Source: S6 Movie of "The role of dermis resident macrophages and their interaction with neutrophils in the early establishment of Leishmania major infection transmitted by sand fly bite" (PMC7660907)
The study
The authors let sand flies (Phlebotomus duboscqi) carrying Leishmania major bite the ears of mice, then use flow cytometry and intravital microscopy to study which skin phagocytes meet the parasites and how these cells behave.

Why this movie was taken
It is a close-up of cells at a bite site in the ear dermis of a living, anaesthetised LysM-GFP mouse, 24 h after the bite. Green: neutrophils (LysM-GFP). White/grey: dermis-resident macrophages (dermal TRMs), labelled by injected fluorescent Manocept, which binds the mannose receptor. Red: RFP-expressing L. major (Ryan strain). Single panel, confocal z-stacks; the methods give one stack about every 45 s. The printed clock runs from 0 to about 7 min 32 s and counts from the start of the clip, not from the bite. Scale bar 5 µm. Some frames may be interpolated or show a surface reconstruction; this is not stated.

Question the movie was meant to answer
How do neutrophils, dermal macrophages and parasites behave relative to one another at the bite site?

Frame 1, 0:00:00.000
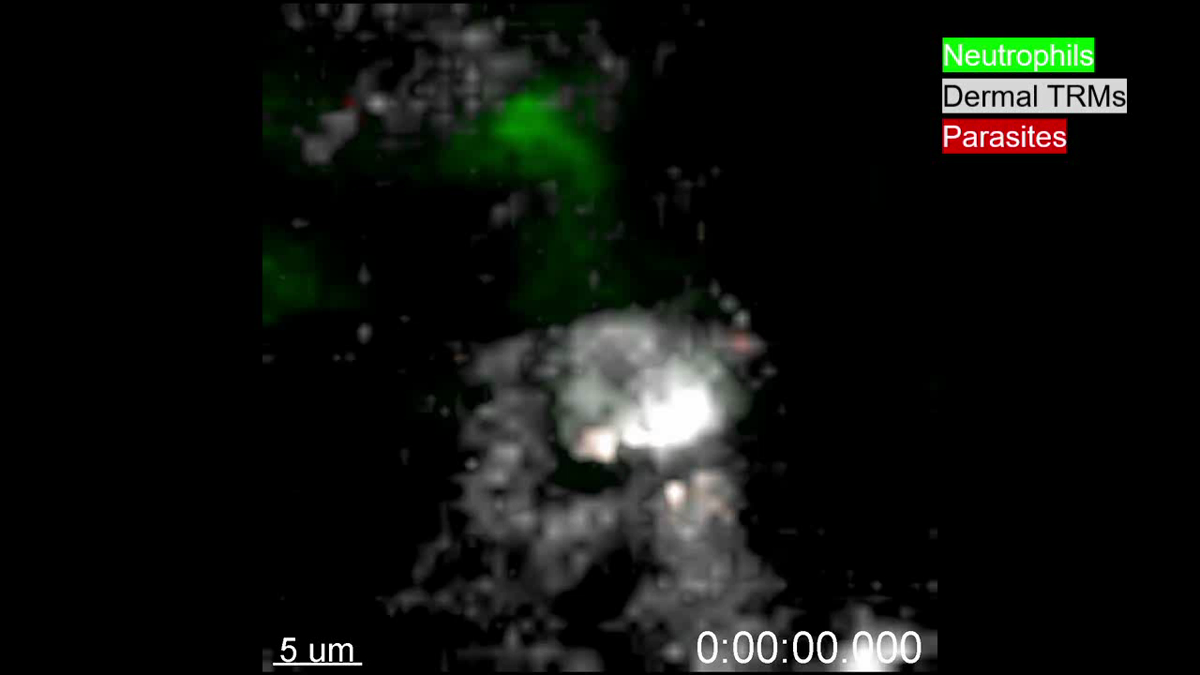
Dermis-resident macrophages are long-lived, mannose receptor-rich scavengers that clear debris and dying cells from the skin. A sand fly bite tears this tissue and deposits parasites, and in earlier studies neutrophils swarm to the wound and engulf many of them. Neutrophils are short-lived, so parasites could reach macrophages either directly or through uptake of infected, dying neutrophils. *Leishmania* can survive in macrophage phagolysosomes, which makes this scavenging a potential route to infection. The movie follows these contacts over a few minutes, 24 h after the bite.

At the start, a compact macrophage body about 10 µm across sits among weaker, irregular Manocept-labelled material, probably macrophage processes or neighbouring macrophages. Its intense Manocept patch probably marks receptor and ligand concentrated in endosomes. Small spots at the edge of this body and just beside it glow strongly for Manocept with only a slight excess of RFP. They could be parasites held in or on macrophages, but autofluorescent granules or signal leaking between channels would look the same. One bright neutrophil lies nearby, stretched and bent as a crawling cell would be, and a second is just showing at greater distance. Much weaker LysM-GFP fills the space between the bright cell and the macrophage; it could be that cell's tail or a separate, dimmer or deeper cell. A barely detectable LysM-GFP haze over the macrophage body could be neutrophil material against it or low LysM activity in the macrophage itself.

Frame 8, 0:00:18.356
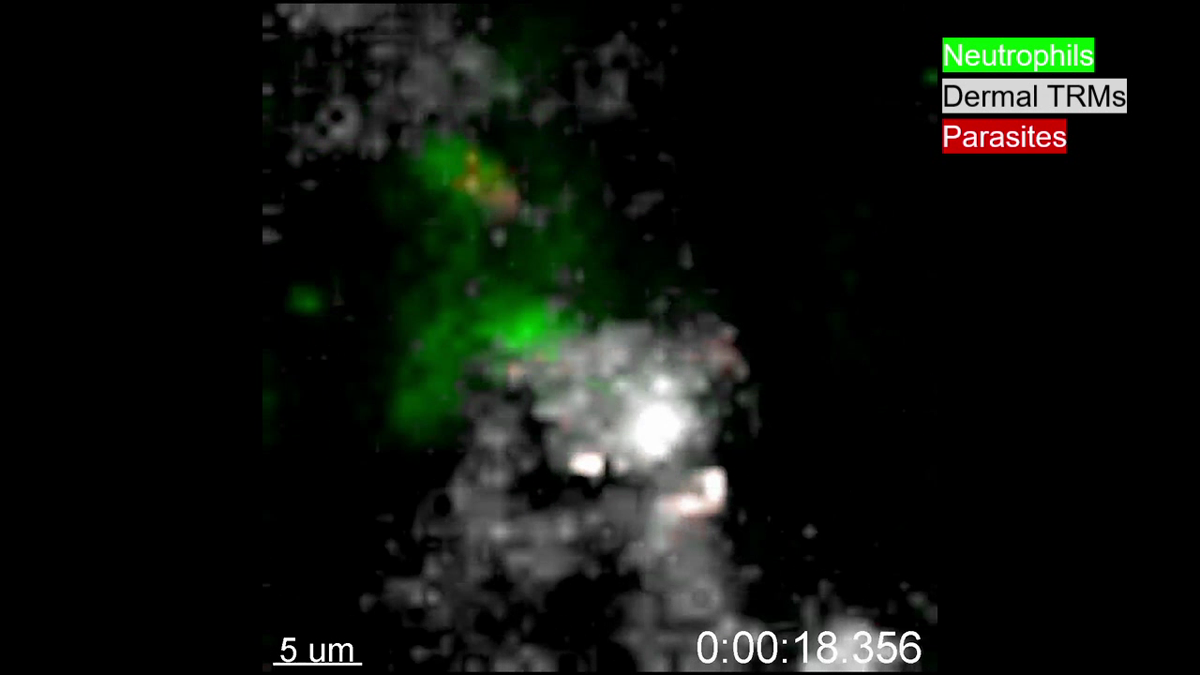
Neutrophils have now reached the resident macrophage. By 8.9 s a second neutrophil has moved farther into view at a distance, while the dim LysM-GFP nearest the macrophage stands apart from the bright cell as its own oval body. By 18 s LysM-GFP spreads along the macrophage's flank, with a bright lobe pressed against its upper edge. The macrophage body stays in place, as expected of a sessile tissue cell visited by patrolling neutrophils. If one cell made this approach, it moved roughly 8 µm in 9 s, much faster than usual neutrophil crawling, so a different cell, a depth change or the clip's timing may contribute.

A patch of RFP about 3-4 µm long now overlaps the upper neutrophil signal, away from the bright Manocept; the neutrophil in this place at 8.9 s showed none, so the parasite has come into view with the new arrival or by a change of depth. Its size fits a parasite carried in or on a neutrophil, though overlap alone cannot prove uptake. RFP-Manocept spots persist at the macrophage's lower margin, while one at its upper edge appears at 8.9 s and then nearly vanishes. The faint LysM-GFP haze over the macrophage body does not clearly change, so its origin stays open. No parasite transfer is resolved.

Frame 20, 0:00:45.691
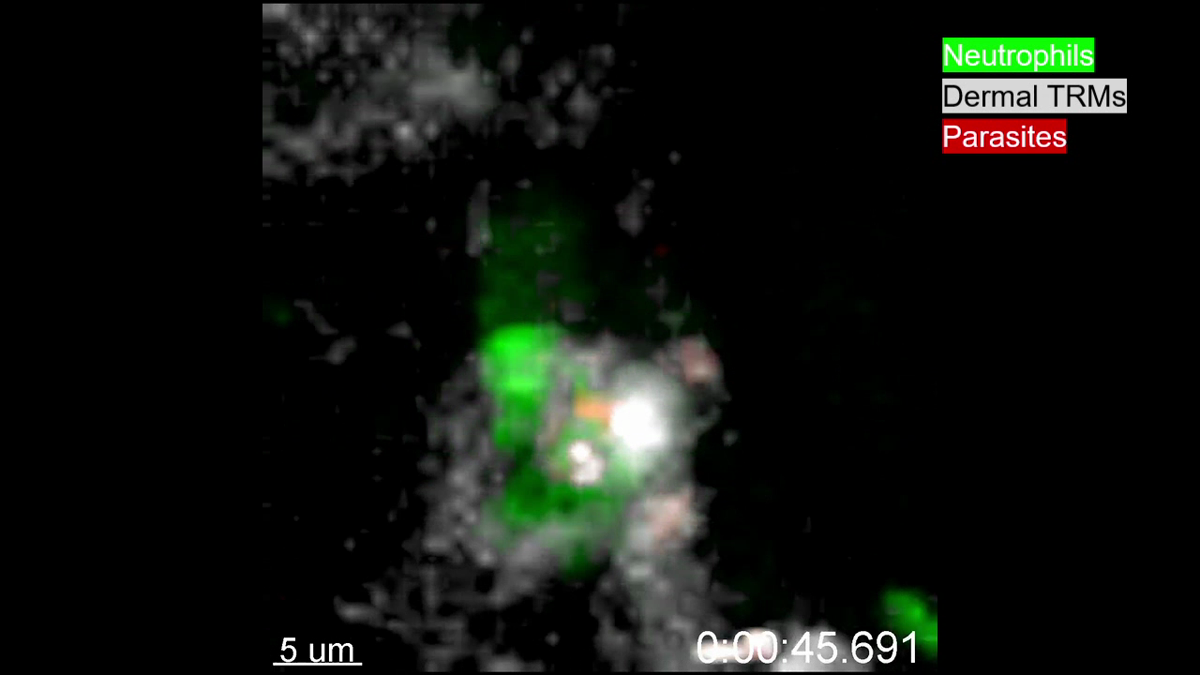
The neutrophil pushes over and around the resident macrophage, and the parasite signal it carries moves with it to the macrophage's core. At 27 s the RFP lies within the neutrophil as two joined pieces spanning about 6 µm, either one bent parasite or two side by side. At 36 s a single rod about 4.5 µm long sits where the neutrophil and macrophage meet, and by 45 s a much smaller piece abuts the intense Manocept patch. This could be the start of a handover, but the neutrophil now lies along the macrophage's flank and lower body, so it may simply be carrying the parasite across it. Much of the RFP is lost at this last step; the rest may lie at another depth or be masked by the very bright Manocept.

If this is one parasite, it travelled about 14 µm in 27 s, fast for neutrophil crawling; the clock may understate real time.

LysM-GFP over the macrophage rises several-fold as the neutrophil spreads there, so this signal is neutrophil in origin. The macrophage body stays put while its lower RFP-Manocept spots rearrange, perhaps through endosome movement or neutrophil pushing. Another LysM-GFP cell appears below, so neutrophils are still patrolling the site.

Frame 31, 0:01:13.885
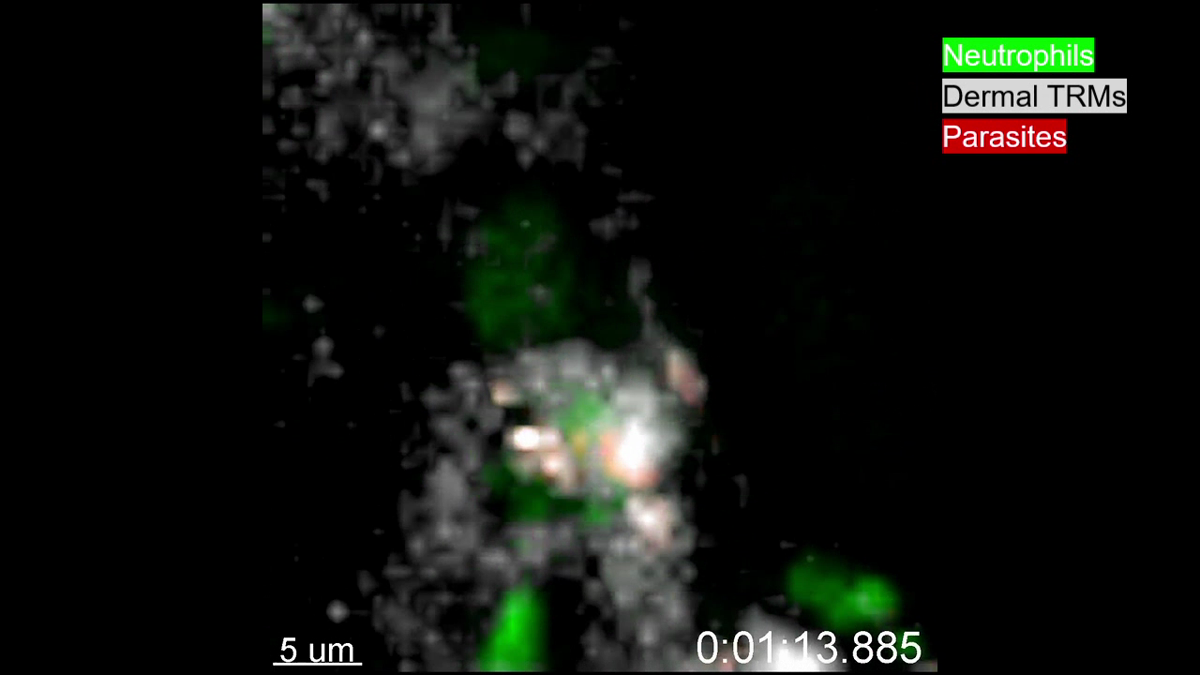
The neutrophil's contact with the resident macrophage loosens, but the parasite signal stays behind. At 55 s the RFP rod spans residual LysM-GFP and the intense Manocept patch. By 64 s it is shorter and merging with the patch, and at 73 s most RFP edges the patch while a small remnant sits in weak LysM-GFP. This fits a parasite passing into the macrophage, though it could have belonged to the macrophage all along or lie at another depth.

The bright neutrophil lobe shifts down the flank and is gone by 73 s, as an elongated neutrophil brightens just below. That may be the same cell leaving, or a second one passing. The weak LysM-GFP left behind could be neutrophil trailing parts or engulfed fragments.

Where the neutrophil lay, RFP-Manocept spots spread and join at 64 s, then separate, suggesting macrophage compartments or processes reorganising at the contact. The other neutrophil below stretches and advances about 2 µm in 19 s toward the macrophage, an ordinary crawling speed.

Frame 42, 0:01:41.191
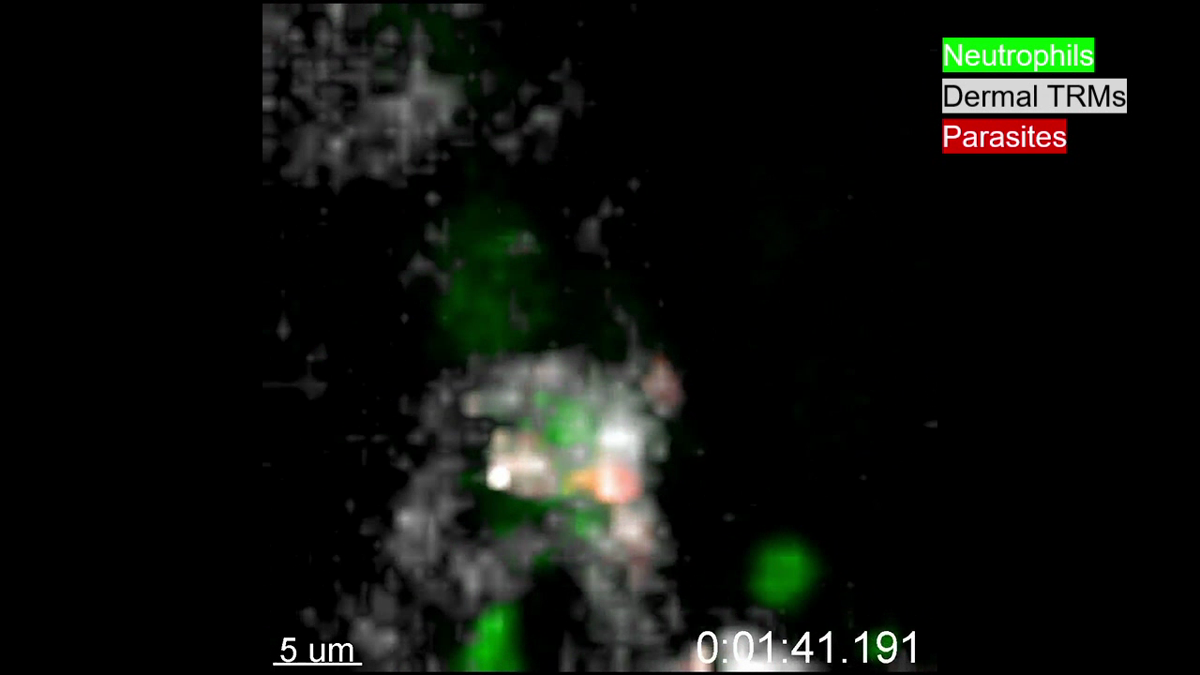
The parasite signal stays with the macrophage after the bright neutrophil has gone, but it now separates from the intense Manocept patch. RFP gathers at the patch's lower edge and by 101 s forms a rounded body about 3 µm across, with a thin strand reaching into weak LysM-GFP. The earlier apparent merging was therefore probably close overlap, not lasting entry into that Manocept-rich compartment. The strand could be a parasite's narrow end or RFP-containing neutrophil material still linking the two; neither a flagellum nor uptake is resolved.

The weak LysM-GFP patches keep their place within the macrophage outline, so retained or engulfed neutrophil fragments now seem likelier than a trailing tail, though low macrophage LysM activity remains possible. The neighbouring RFP-Manocept spots regroup without leaving, consistent with endosome movement.

The approaching neutrophil shortens and rounds up by 92–101 s. It has probably paused to reorient or turned in depth; roundness alone does not show death. The neutrophil just below the macrophage shifts little beyond tissue drift.

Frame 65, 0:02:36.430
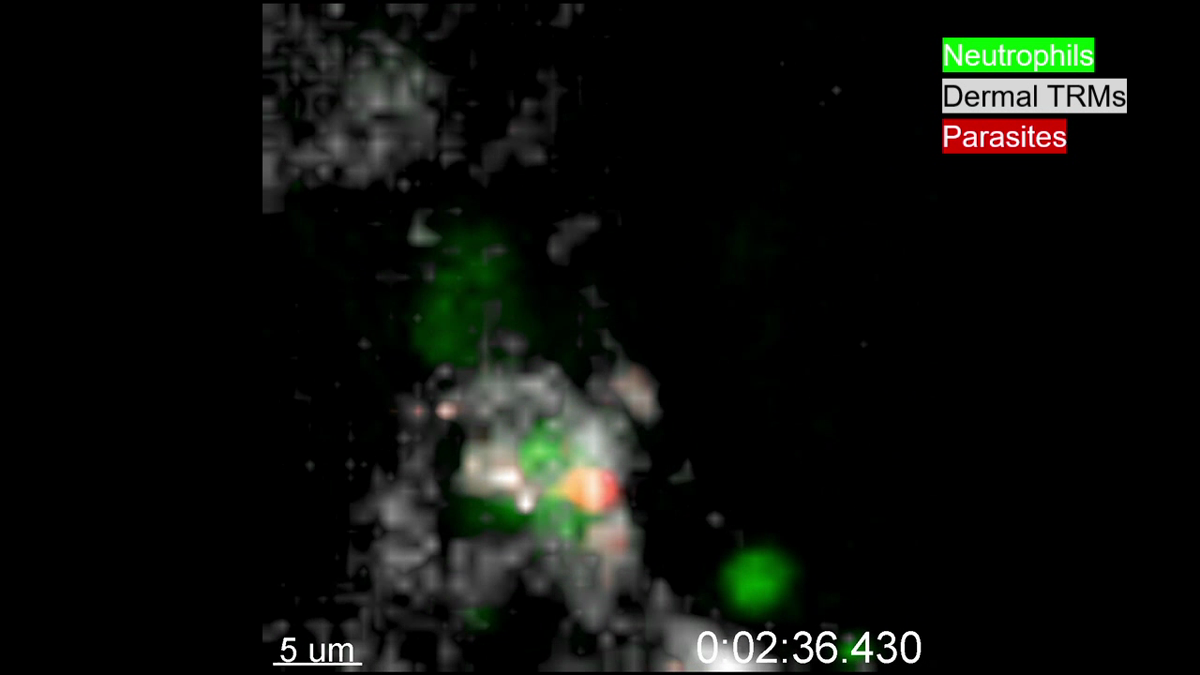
The parasite now settles into a stable association with the resident macrophage. For 55 s its RFP signal, a wedge about 4 µm long, holds its place in the macrophage outline, moving only with the tissue drift. Its narrow end keeps overlapping weak LysM-GFP, which stays in the macrophage too. Around 1:59 both signals step up by about a third together, more like the pair moving into better focus than new neutrophil material arriving. Parasite and neutrophil material may therefore share one engulfed package, as in clearance of neutrophil debris, but a low-LysM macrophage holding the parasite alone would look similar, and uptake is still not resolved.

The adjacent Manocept patch loses its sharp focus and dims by about a fifth, while Manocept-labelled material farther away hardly changes. This local loss could be ligand-loaded endosomes dispersing or the patch shifting in depth. The other RFP-Manocept spots shuffle locally, and one persists at the opposite upper margin, fitting trafficking within a stationary cell.

Intact neutrophils come and go without visibly taking this parasite: the one below fades from view by 147 s, and another appears briefly beyond the far flank around 119–129 s. The rounded neutrophil keeps its distance from the macrophage, so its pause is real; whether it is resting or dying remains unclear.

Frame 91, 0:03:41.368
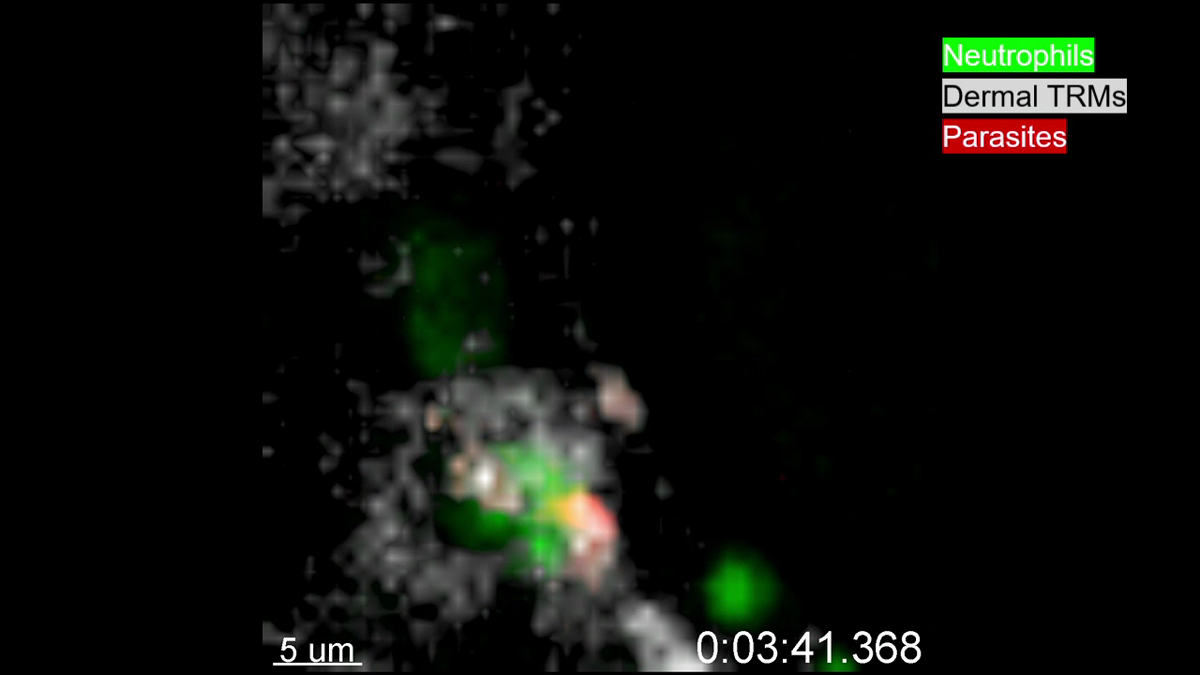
The resident macrophage keeps the parasite close to neutrophil material, and that material now looks less like scraps. From about 2:55 its LysM-GFP lobes brighten and join around the parasite's narrow end. With the crescent in a Manocept-poor pocket, they span roughly 8 µm, the size of one neutrophil. My earlier preference for fragments may therefore be wrong: the macrophage may be wrapping, or have engulfed, most of a neutrophil with the parasite in or against it. A live neutrophil lying above or below would look similar, and a depth shift could cause the brightening.

The parasite swings from lying across the macrophage to slanting along its outer margin, moving only about 1 µm relative to the tissue. Its RFP now meets the RFP-Manocept patch below, consistent with closer contact with macrophage membrane or endosomes; fusion is not resolved. Slow macrophage remodelling or repositioning of the neutrophil could turn it.

The rounded LysM-GFP cell still does not crawl. At about 4 µm across it may be a shallow slice through a neutrophil or a dying fragment. The dim neutrophil above also stays put, so patrolling is quiet here.

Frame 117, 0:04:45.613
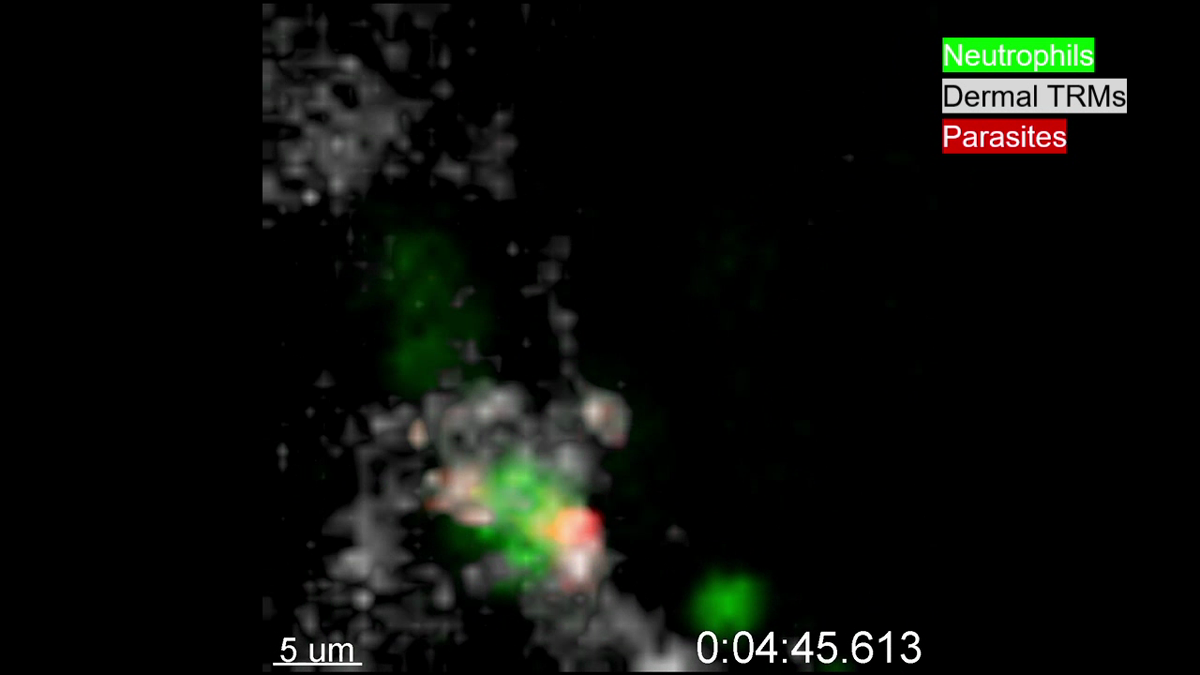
The resident macrophage, the parasite and the neutrophil material stay together as one stable unit for another minute. The LysM-GFP lobes now form a more continuous mass beside the parasite, while the crescent below is partly lost. This mass shifts by only about 1 µm, in step with the macrophage's RFP-Manocept spots. A crawling neutrophil would normally have moved on, so retention by the macrophage becomes more likely than a chance overlap in depth, though an arrested neutrophil pressed against it would look the same.

The parasite keeps its size and brightness: its RFP stays about 4–4.5 µm long, still overlapping LysM-GFP on one side and Manocept on the other, and only its slant wavers. It is neither being digested nor visibly remodelled; rounding into an amastigote takes about 24–50 h in culture (measured in *L. donovani*, PMC9505065). If the neutrophil material is engulfed, its persistent GFP suggests it is not yet strongly acidified, since eGFP dims below about pH 6 (PMC11024195), nor digested.

The rounded LysM-GFP cell moves only with the tissue and stays bright, arguing against lysis but not against early apoptosis.

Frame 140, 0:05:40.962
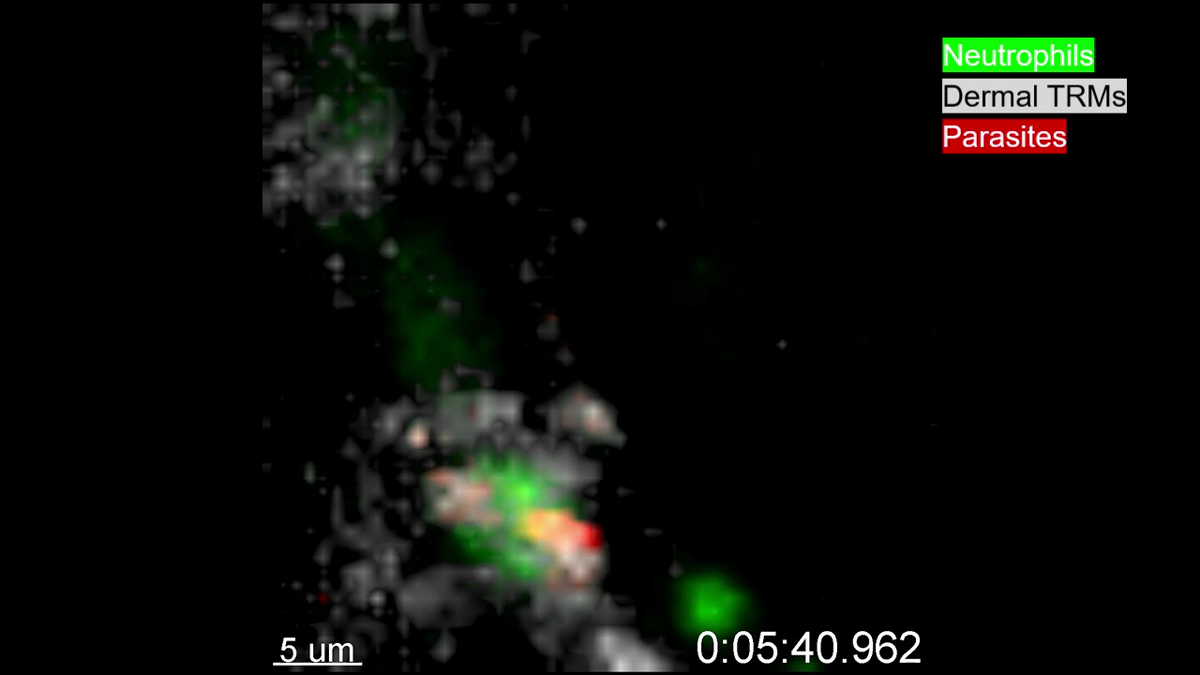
The parasite stays lodged between macrophage and neutrophil material, changing its outline but not its amount of RFP. It shortens briefly to under 4 µm around 4:55–5:04, then lengthens again from 5:13 to a wedge about 5 µm long by 5:41. So quick a reversal suggests a parasite tilting in depth rather than rounding into an amastigote. The wedge's inner end lies between two LysM-GFP lobes, its middle overlaps Manocept and its outer tip shows mostly RFP. The parasite may therefore be only partly enclosed, or held in a compartment that Manocept does not fill; uptake remains unresolved.

The lobes change shape but do not leave or clearly dim, so the neutrophil material is still retained, with no sign of rapid digestion. The RFP-Manocept spots likewise shuffle only locally.

The rounded LysM-GFP cell edges only about half a micrometre closer to the macrophage, once tissue drift is allowed for, without stretching into a crawling shape. Farther away, weak LysM-GFP appears over neighbouring Manocept-labelled material from about 5:22, probably another neutrophil visiting or rising into view.

